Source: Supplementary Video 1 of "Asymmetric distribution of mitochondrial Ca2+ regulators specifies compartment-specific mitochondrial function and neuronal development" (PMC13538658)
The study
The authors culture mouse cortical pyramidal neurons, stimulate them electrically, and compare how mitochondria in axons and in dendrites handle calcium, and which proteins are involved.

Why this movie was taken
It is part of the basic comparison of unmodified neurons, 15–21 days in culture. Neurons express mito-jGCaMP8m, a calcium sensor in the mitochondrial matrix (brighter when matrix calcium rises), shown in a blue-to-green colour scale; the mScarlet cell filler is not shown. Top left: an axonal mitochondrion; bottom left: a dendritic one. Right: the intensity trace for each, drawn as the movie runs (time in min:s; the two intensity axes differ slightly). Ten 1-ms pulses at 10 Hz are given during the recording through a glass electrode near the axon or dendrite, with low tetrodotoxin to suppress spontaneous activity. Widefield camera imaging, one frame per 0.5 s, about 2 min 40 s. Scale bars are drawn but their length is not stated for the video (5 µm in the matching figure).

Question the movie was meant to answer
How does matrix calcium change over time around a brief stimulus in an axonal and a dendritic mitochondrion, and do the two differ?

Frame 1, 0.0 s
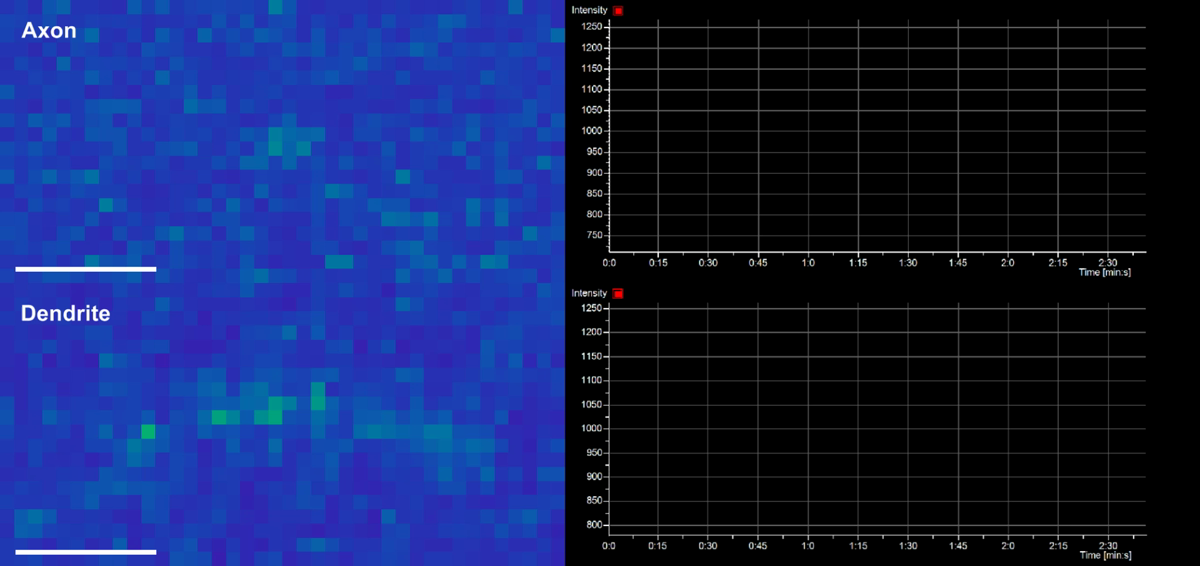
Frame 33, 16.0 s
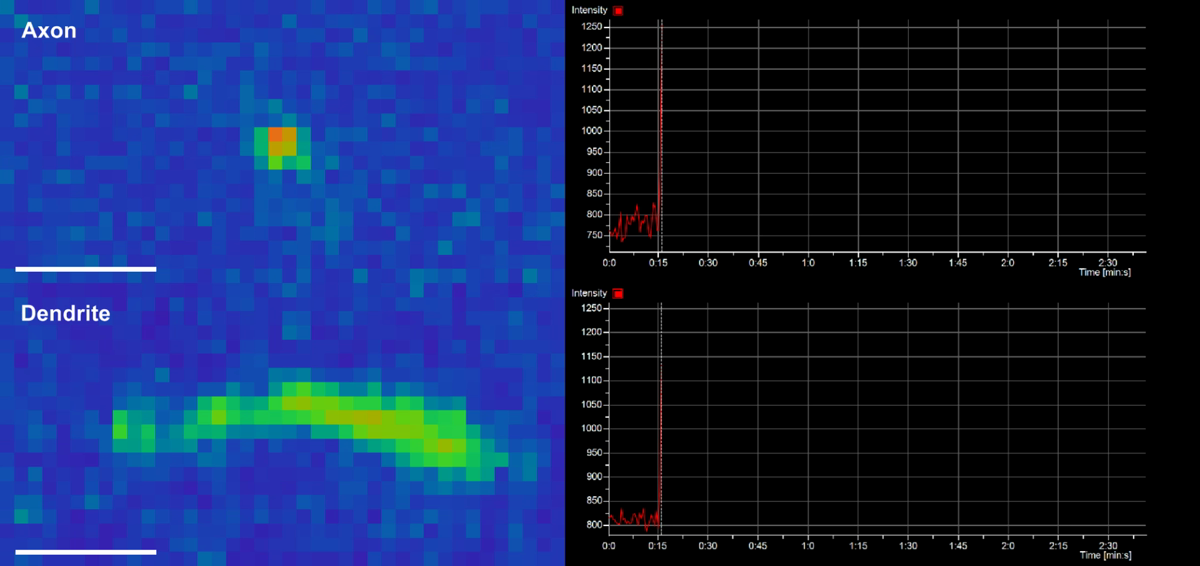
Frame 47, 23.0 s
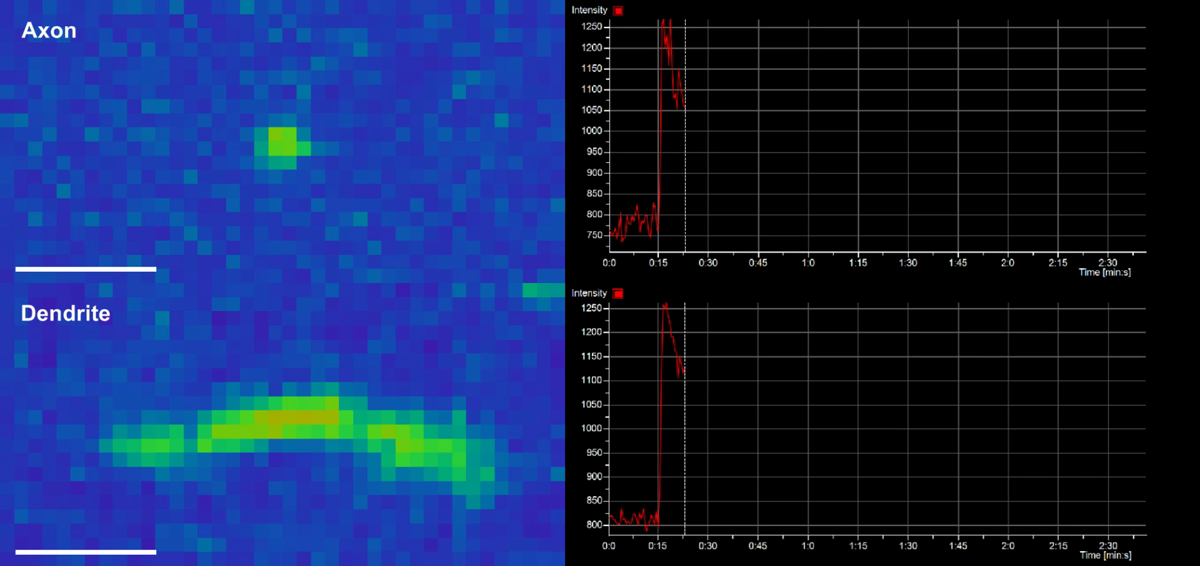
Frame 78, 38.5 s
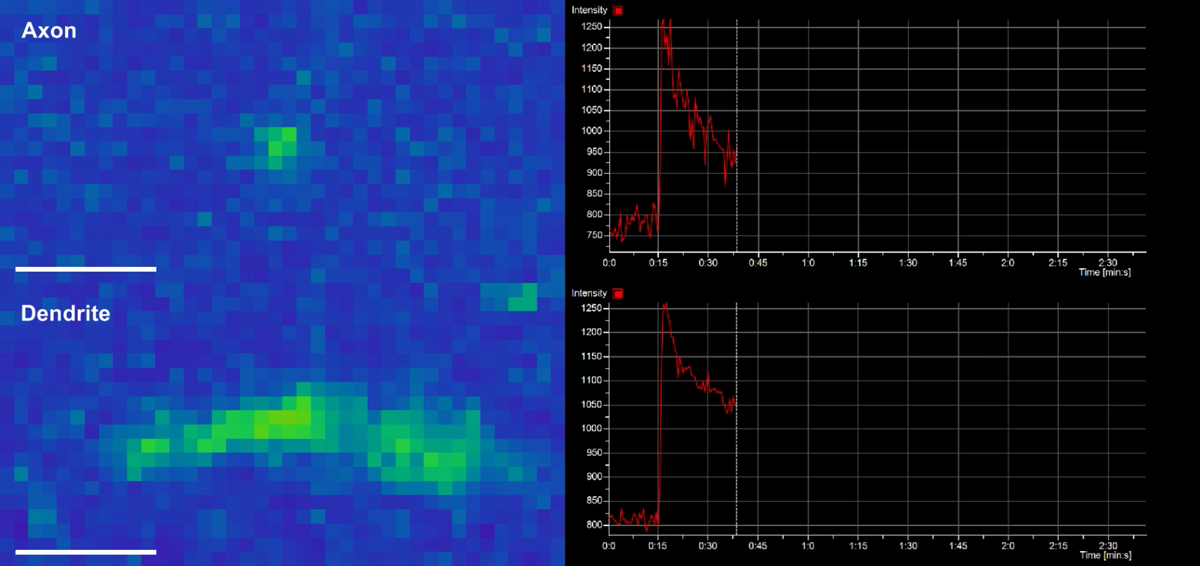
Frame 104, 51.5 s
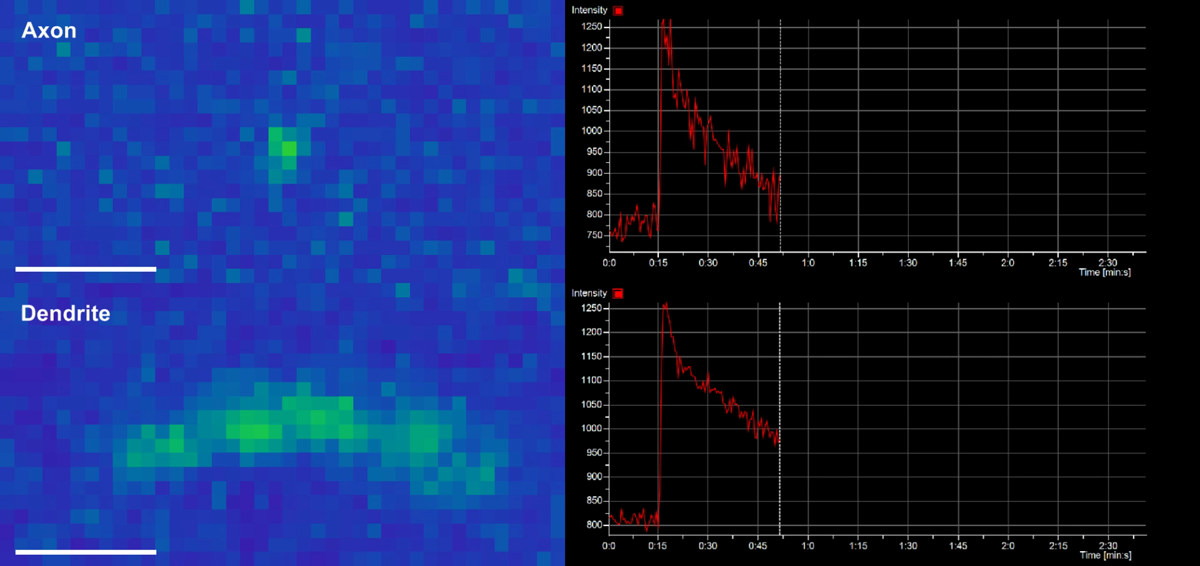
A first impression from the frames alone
Dendritic matrix loads from one end, then the brightest zone shifts to the middle. At 16.0 s the half away from the gap is brightest. By 18.0 s the brightest zone is the middle and the adjoining half. The earlier notes put the first rise at 15.5 s, at that end only. Seen: an ordered fill and a shift of the maximum. Known: matrix calcium is heavily buffered, so spread along a matrix can be slow, and uptake follows local cytosolic calcium. Inference: the first end may face a local entry or ER release site, or calcium may move along the matrix or cytosol. Electrode position is a simpler cause. This would make one long mitochondrion a spatially graded sensor and not a single compartment.

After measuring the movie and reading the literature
One end of a dendritic mitochondrion fills first
In one recorded response, calcium in a long dendritic mitochondrion (or a short row of them) rose at one end about half a second before the rest; the bright spot that then appeared in the middle is only its usual resting brightness pattern returning.

What cannot be settled comes first. This movie holds one stimulus, no cytosolic signal and no electrode position, so the cause of any order along the mitochondrion is untested, and it cannot be shown that the object is one mitochondrion.

I reduced the movie to native pixels, inverted the colour scale and normalised each part to its own later plateau, so that uneven sensor brightness cannot imitate order.

In this one response the order is real. At 15.5 s, within the stimulus, the two main right-hand segments have made 35% and 59% of their rise (8-11 standard deviations), while the left half is at rest. At 16.0 s the right is full and the mid-left is at 35-57%. At 16.5 s all parts are level. Unevenness in those two frames is four to five times the largest null value and survives rescaling and different region widths.

The second half of the claim fails. The middle is brightest by 18 s, but also at rest: the mid/right ratio is 1.11 at rest, 0.72 and 0.80 at onset, and about 1.15 afterwards. Nothing moves to the middle.

Uneven onset appears in six of seven other first-stimulus dendritic panels, from three of three movies opened. The early region differs: right end in both Video 7 panels, left in Video 5 control and MICU2, both ends in MICU1, left-centre in Video 3 CPA. Video 3 control is even within noise. Some of the six are weak, resting on one end or one frame, and none of three second stimuli is clearly above noise, so no stable site is shown.

The simplest account, an inference, is that calcium outside the mitochondrion reaches uptake level earlier in one stretch of dendrite. The paper reports ER-dependent dendritic uptake and a pipette close to its target. Travel along the matrix is possible but unnecessary, and the left fragment does not come last. A dim gap and focus changes on the right leave room for neighbouring mitochondria filling in turn. At two frames per second the 0.6 s lag is barely sampled.

The paper averages whole mitochondria and says local microdomains are beyond its imaging; its main figures were not available to view. The nearest paper I opened reports single-mitochondrion hotspots in cortical dendrites, and another reports synchrony over about 15 µm. What may be new is only the sub-second order along one object, and older work on limited matrix diffusion that I could not open may already cover it. The practical value is a caution: whole-mitochondrion rise traces can blur a staggered onset.

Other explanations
1. Two or more separate or overlapping mitochondria, each filling as a unit (about 25%, compatible with the main explanation). For: dim gap at cols 12-13; transverse width of the right part varies 1.34-2.27 px and at times differs from the middle; the left fragment is somewhat ahead of its neighbour. Against: smooth grade at 16.0 s over cols 19-34 (0.53, 0.77, 0.90, 0.96, 1.03). Not excluded in widefield at about 0.5 µm per pixel.
2. Calcium moving along the matrix from one entry site (about 10%). For: apparent speed about 10 µm/s over about 7 µm is slow (inference). Against: left end is not last; levels equal within one frame; a cytosolic gradient gives the same picture.
3. Sensor non-linearity or saturation exaggerating the lead: a contributor, not the cause, since at 15.5 s one end is 8-11 sd up while cols 6-22 are at rest.
4. Motion, focus or display artefact (under 5%). Drift under about 1 px and focus changes exist, but the contrast is stimulus-timed and survives ROI and rescaling tests.
5. Noise: excluded for frames 32-33.

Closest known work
Nearest paper opened: PMC8906805 (passages). Paired EPSP and spikes give a single localised mitochondrial hotspot near a presumed active spine in cortical dendrites. Same: local dendritic mitochondrial uptake. Left as new: sub-second order along one mitochondrion-like object.
PMC6872662 (passages): in vivo dendritic transients are synchronous over about 15 µm, beyond one mitochondrion; speaks against lasting gradients, but no sub-second order in the passages read.
PMC7029041 (passages): subcellular mitochondrial domains differ, assumed from different thresholds; the same idea, not along-mitochondrion dendritic timing.
PMC13538658 (source, opened): whole-mitochondrion averages.
PMC7349584, PMC10766606: search openings only, not opened.
From memory, leads and not tests: Gerencser & Adam-Vizi 2005 (limited intramitochondrial Ca2+ diffusion), Szabadkai 2004 (intraorganellar Ca2+ waves). Searches did not return them; a guessed id was not in the collection. They could make this already known.

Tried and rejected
Shift of the maximum as calcium movement: rejected, the plateau matches the resting profile. Steady one-way wave: not supported; mid-left is latest. Fixed preferred end: rejected across recordings. Decay differences by segment: no clear ordered pattern.

Measurements against or weakening the repeat claim: V3 control first stimulus within noise (10.5 vs null 15.3); V5 MICU1 has a noisy baseline (45.1 vs null 23.7); V5 control rests largely on its right end (0.23 while most of the rest is 0.75 or more), near the panel edge; V7 shScramble rests on its thin right end in one frame (0.45, then 0.80 against about 1, within noise), which could be a separate mitochondrion; V3 CPA is uneven in one frame only. Second stimuli: V3 control 18.3 against baseline maximum 11.6 but plateau maximum 19.4; MICU1 and MICU2 within noise. V3 CPA and V5 control second stimuli were not analysed (little visible response). Axonal mitochondrion as spatial control: only 4 bright pixels, too small.

